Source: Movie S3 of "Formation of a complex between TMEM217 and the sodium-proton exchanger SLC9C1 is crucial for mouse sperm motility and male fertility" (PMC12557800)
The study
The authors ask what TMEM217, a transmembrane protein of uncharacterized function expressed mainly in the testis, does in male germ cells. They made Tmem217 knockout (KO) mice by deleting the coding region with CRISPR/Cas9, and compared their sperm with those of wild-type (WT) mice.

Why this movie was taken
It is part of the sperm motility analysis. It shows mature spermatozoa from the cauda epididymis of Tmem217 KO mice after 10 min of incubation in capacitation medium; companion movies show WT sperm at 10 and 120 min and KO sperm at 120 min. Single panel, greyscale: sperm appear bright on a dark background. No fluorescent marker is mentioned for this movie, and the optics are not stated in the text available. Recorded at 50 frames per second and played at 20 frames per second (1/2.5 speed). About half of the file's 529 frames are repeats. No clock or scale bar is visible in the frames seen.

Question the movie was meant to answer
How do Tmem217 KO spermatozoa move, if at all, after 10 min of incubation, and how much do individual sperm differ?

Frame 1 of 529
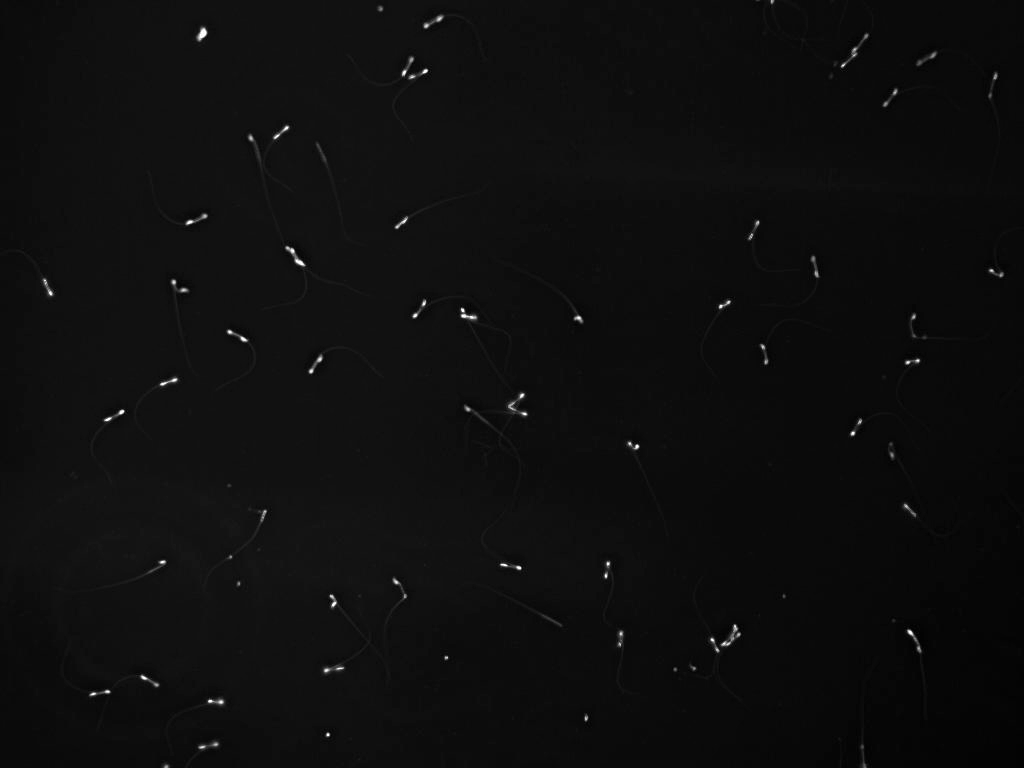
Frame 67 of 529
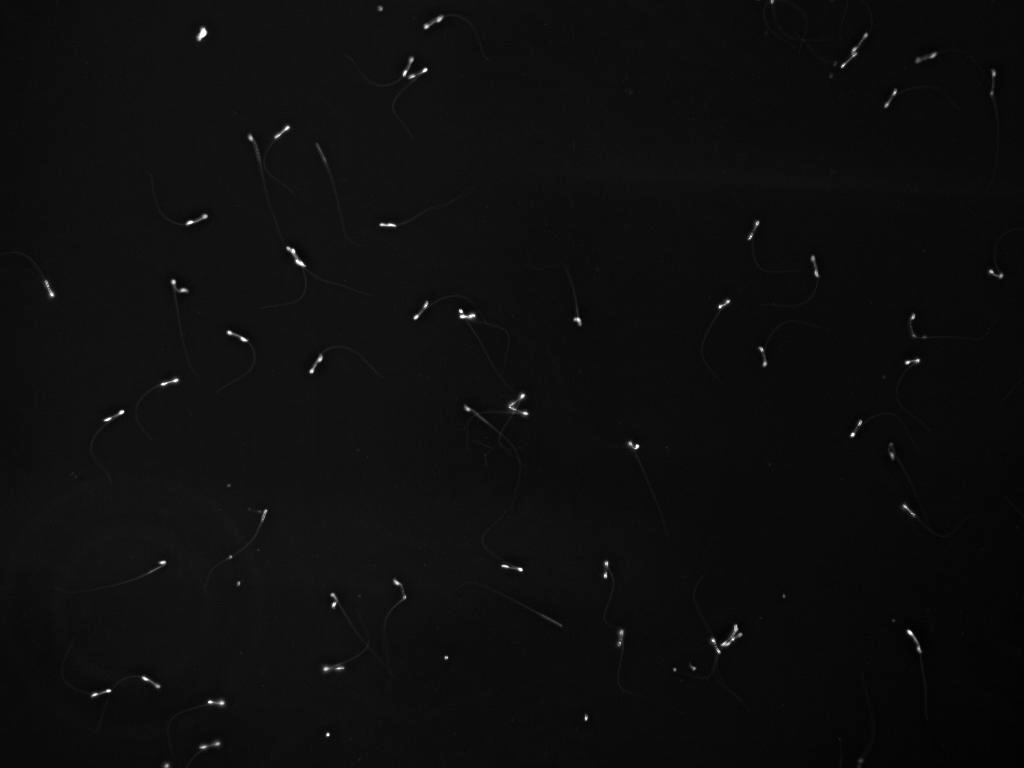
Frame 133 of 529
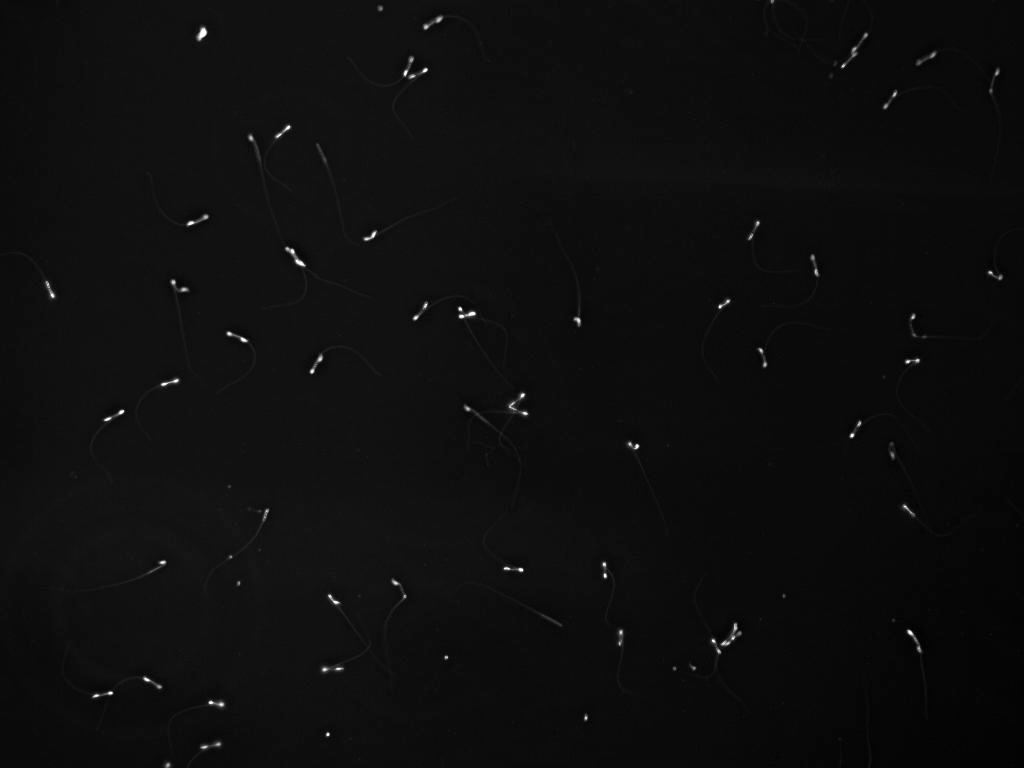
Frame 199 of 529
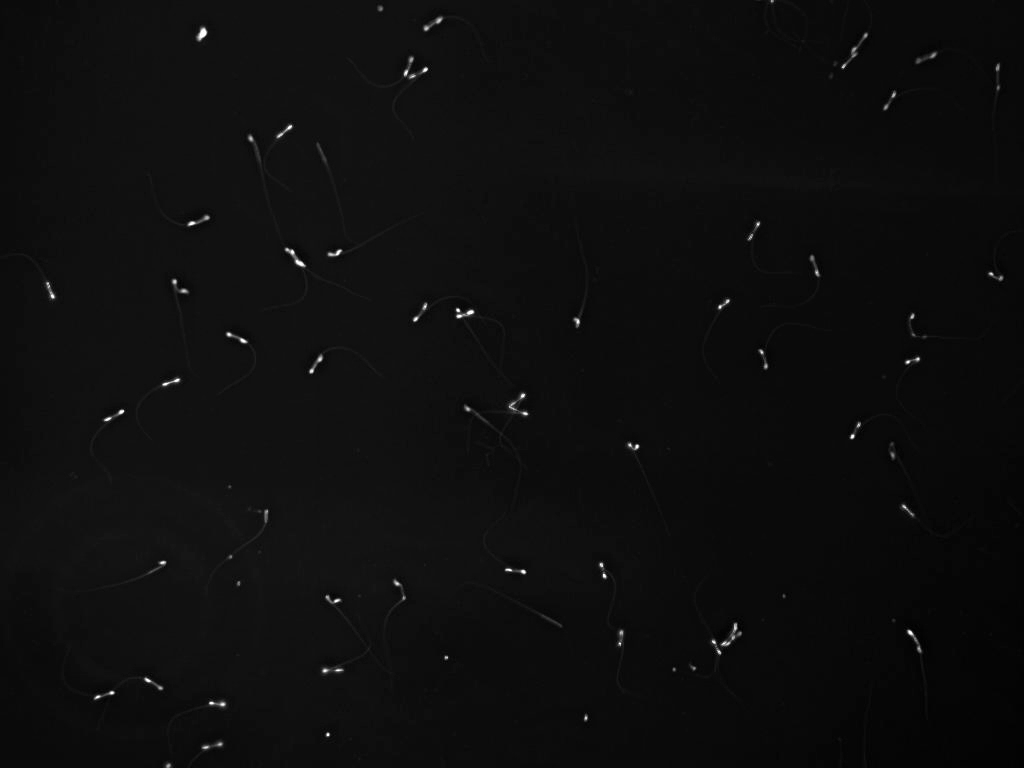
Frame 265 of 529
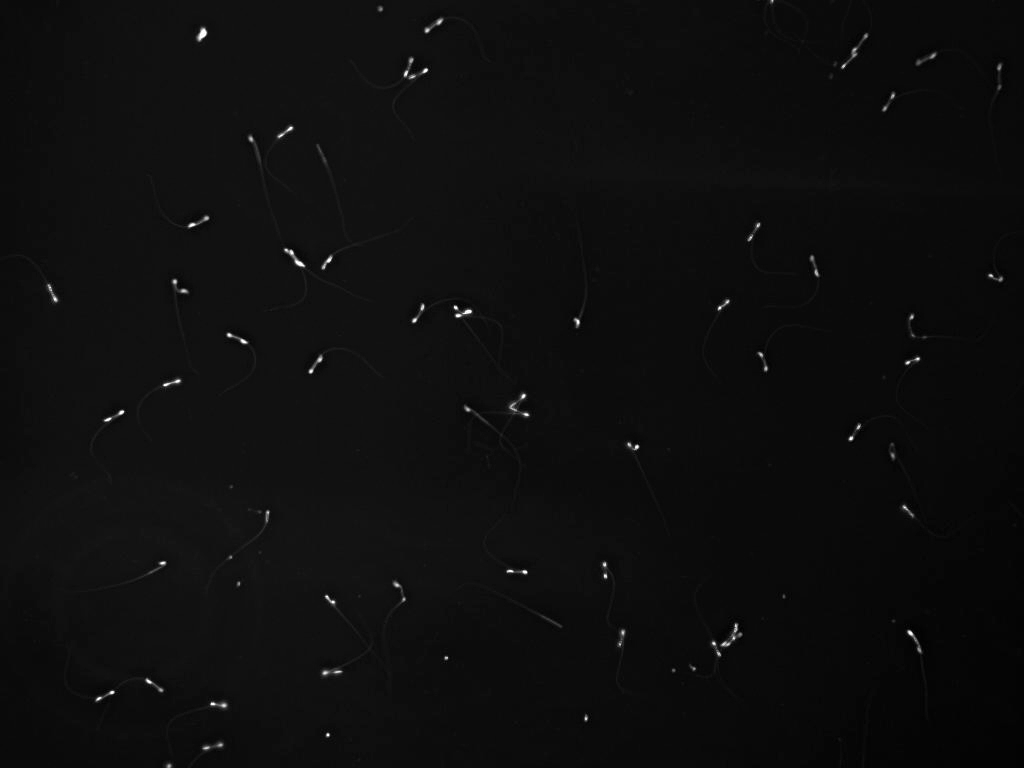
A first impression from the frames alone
A non-travelling sperm alternates very slowly between folds on opposite sides near the head, as if its bend generator runs without wave propagation. Seen: the cell is folded at the start, nearly straight around frames 106-133, in a V toward the other side around 182-242, open again near 265-287, folded again on its first side around 331, nearly straight near 453 and in the opposite V by 501-529. The head barely moves and no clear wave reaches the outer tail. One full cycle takes roughly 320 file frames, about 6 s if every file frame is new, whereas the swimmers swing several times per second. Established: alternating bends need dynein activity to switch between opposing doublet groups. Inference: switching may persist in this cell at a very low rate with propagation failing past the midpiece, as might occur with low cAMP or ATP. A rigid folded cell slowly rolling about its tail would project the same sequence.

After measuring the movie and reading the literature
A folded mutant sperm slowly rolls in place
One knockout mouse sperm that seems to fold to one side, straighten and fold to the other is most likely stuck in a fixed fold and turning slowly about its own length, roughly once every seven seconds.

What could not be tested comes first. This is one cell, seen for about 1.6 cycles in one focal plane, so fold angle and roll cannot be separated directly; its outer tail was too faint to follow, and the cause of the motion is untested.

The first reader saw a non-travelling Tmem217 KO sperm fold to one side, straighten and fold to the other, and proposed a bend generator switching slowly without sending a wave down the tail. The alternation is real: the head swings about 5 px to each side of the tail axis with a period of about 340 frames, near 7 s at 50 fps. Three other folded cells and a hook-necked neighbour do not do this, and drift is about 1 px.

The straightening is not supported. If the fold opened, the head should move away along the axis as it crosses the tail line. In 3 of 3 crossings it did not (8.2, 6.9 and 8.2 px, against 8.1-8.4 px in the folded views), while the same kind of measure detected lengthening in a sperm of Movie S4 that really swings its head. A fixed axial position fits better than an arm swinging in plane (RMSE 0.46 against 0.81 px). The head narrows at 3 of 3 crossings, as a flat mouse head would edge-on. Its shape differs between leaving and reaching a side, which favours continued turning over rocking.

Some measurements do not help. The head dims clearly at only 2 of 3 crossings, the bright part is 1.5-2 px longer at 2 of 3, and mirror and reversed-time matching do not discriminate. I therefore put a rolling, fixed fold at about 85%.

The fold itself is in the source paper, which shows hairpins in Fig. 3E and counts them in SI Fig. S3E. Similar folds occur in Slc22a14 knockouts. Rolling of mouse sperm, with the head turning perpendicular to the chamber, is known from PMC4354980, and sAC-null sperm twitch in place. I found no report of a folded sperm turning slowly in place, but this combines known parts.

Residual beating, local flow or contact with a neighbour's crossing tail could each drive the turn. No second example was seen in the five other movies, three of which were viewed only in overview and one of which is shorter than a cycle. The practical point is that in single-plane movies a rolling folded sperm can look like slow flagellar bending.

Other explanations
Slow active switching of a midpiece bend, without propagation: about 7%. For: periodic alternation, slightly longer bright mask at 2 of 3 crossings. Against: no head-to-fold lengthening at 3 of 3 crossings with a working positive control, worse planar fit, edge-on narrowing at 3 of 3. Twist plus bend is not excluded.

Rocking instead of full turns: about 25% within rolling. For: reversed-crossing correlation is as high (0.950 against 0.954). Against: head shape by branch.

Driver of the roll, weak beating against flow or contact: undecided. The other 3 folds stay still, which argues against uniform flow but they may be stuck. The target's tail crosses a neighbour's tail.

Mixed or unlisted causes: about 5%. Pure image artefact: under 3%.

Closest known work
Nearest opened: PMC4354980. Mouse sperm roll about the long axis; during a roll the head plane is briefly perpendicular to the chamber and the waves look linear. Same projection effect; differs in being beating sperm without a hairpin, rolling with the beat.

PMC12557800 (source, opened): same hairpins in the same KO; turning not described.

PMC5095606 (opened): Slc22a14 KO mouse sperm folded at 180 deg or V-shaped near the midpiece/principal-piece boundary, partly osmotic; no rolling in the passages read.

PMC11855772 (opened): sAC KO sperm barely twitch in place; no folds or rolling in the passages read.

PMC10875271 (abstract only): Tmem225 KO hairpin-loop sperm. PMC6023239 (abstract only): rolling chirality in mouse sperm.

Left as new: only the single example of a folded KO sperm turning slowly in place.

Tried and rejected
Frame-repeat tests found no exact repeats. Brightest-pixel tracking jumped between the two lobes, so head offset in tail coordinates replaced it. Mirror and whole-window correlations did not discriminate. Tail high-pass spectrum had scattered peaks (0.7-3.4 Hz, sd 0.5-0.7 px) and no static-tail control, so no beat is claimed. A 14-crop survey for more folded cells added no clear second roller; one tight-bent cell at (578, 318) swings its tail and changes head shape, not measured further. My first draft said the head dims at all three crossings and treated mirror matching as support; both are withdrawn.

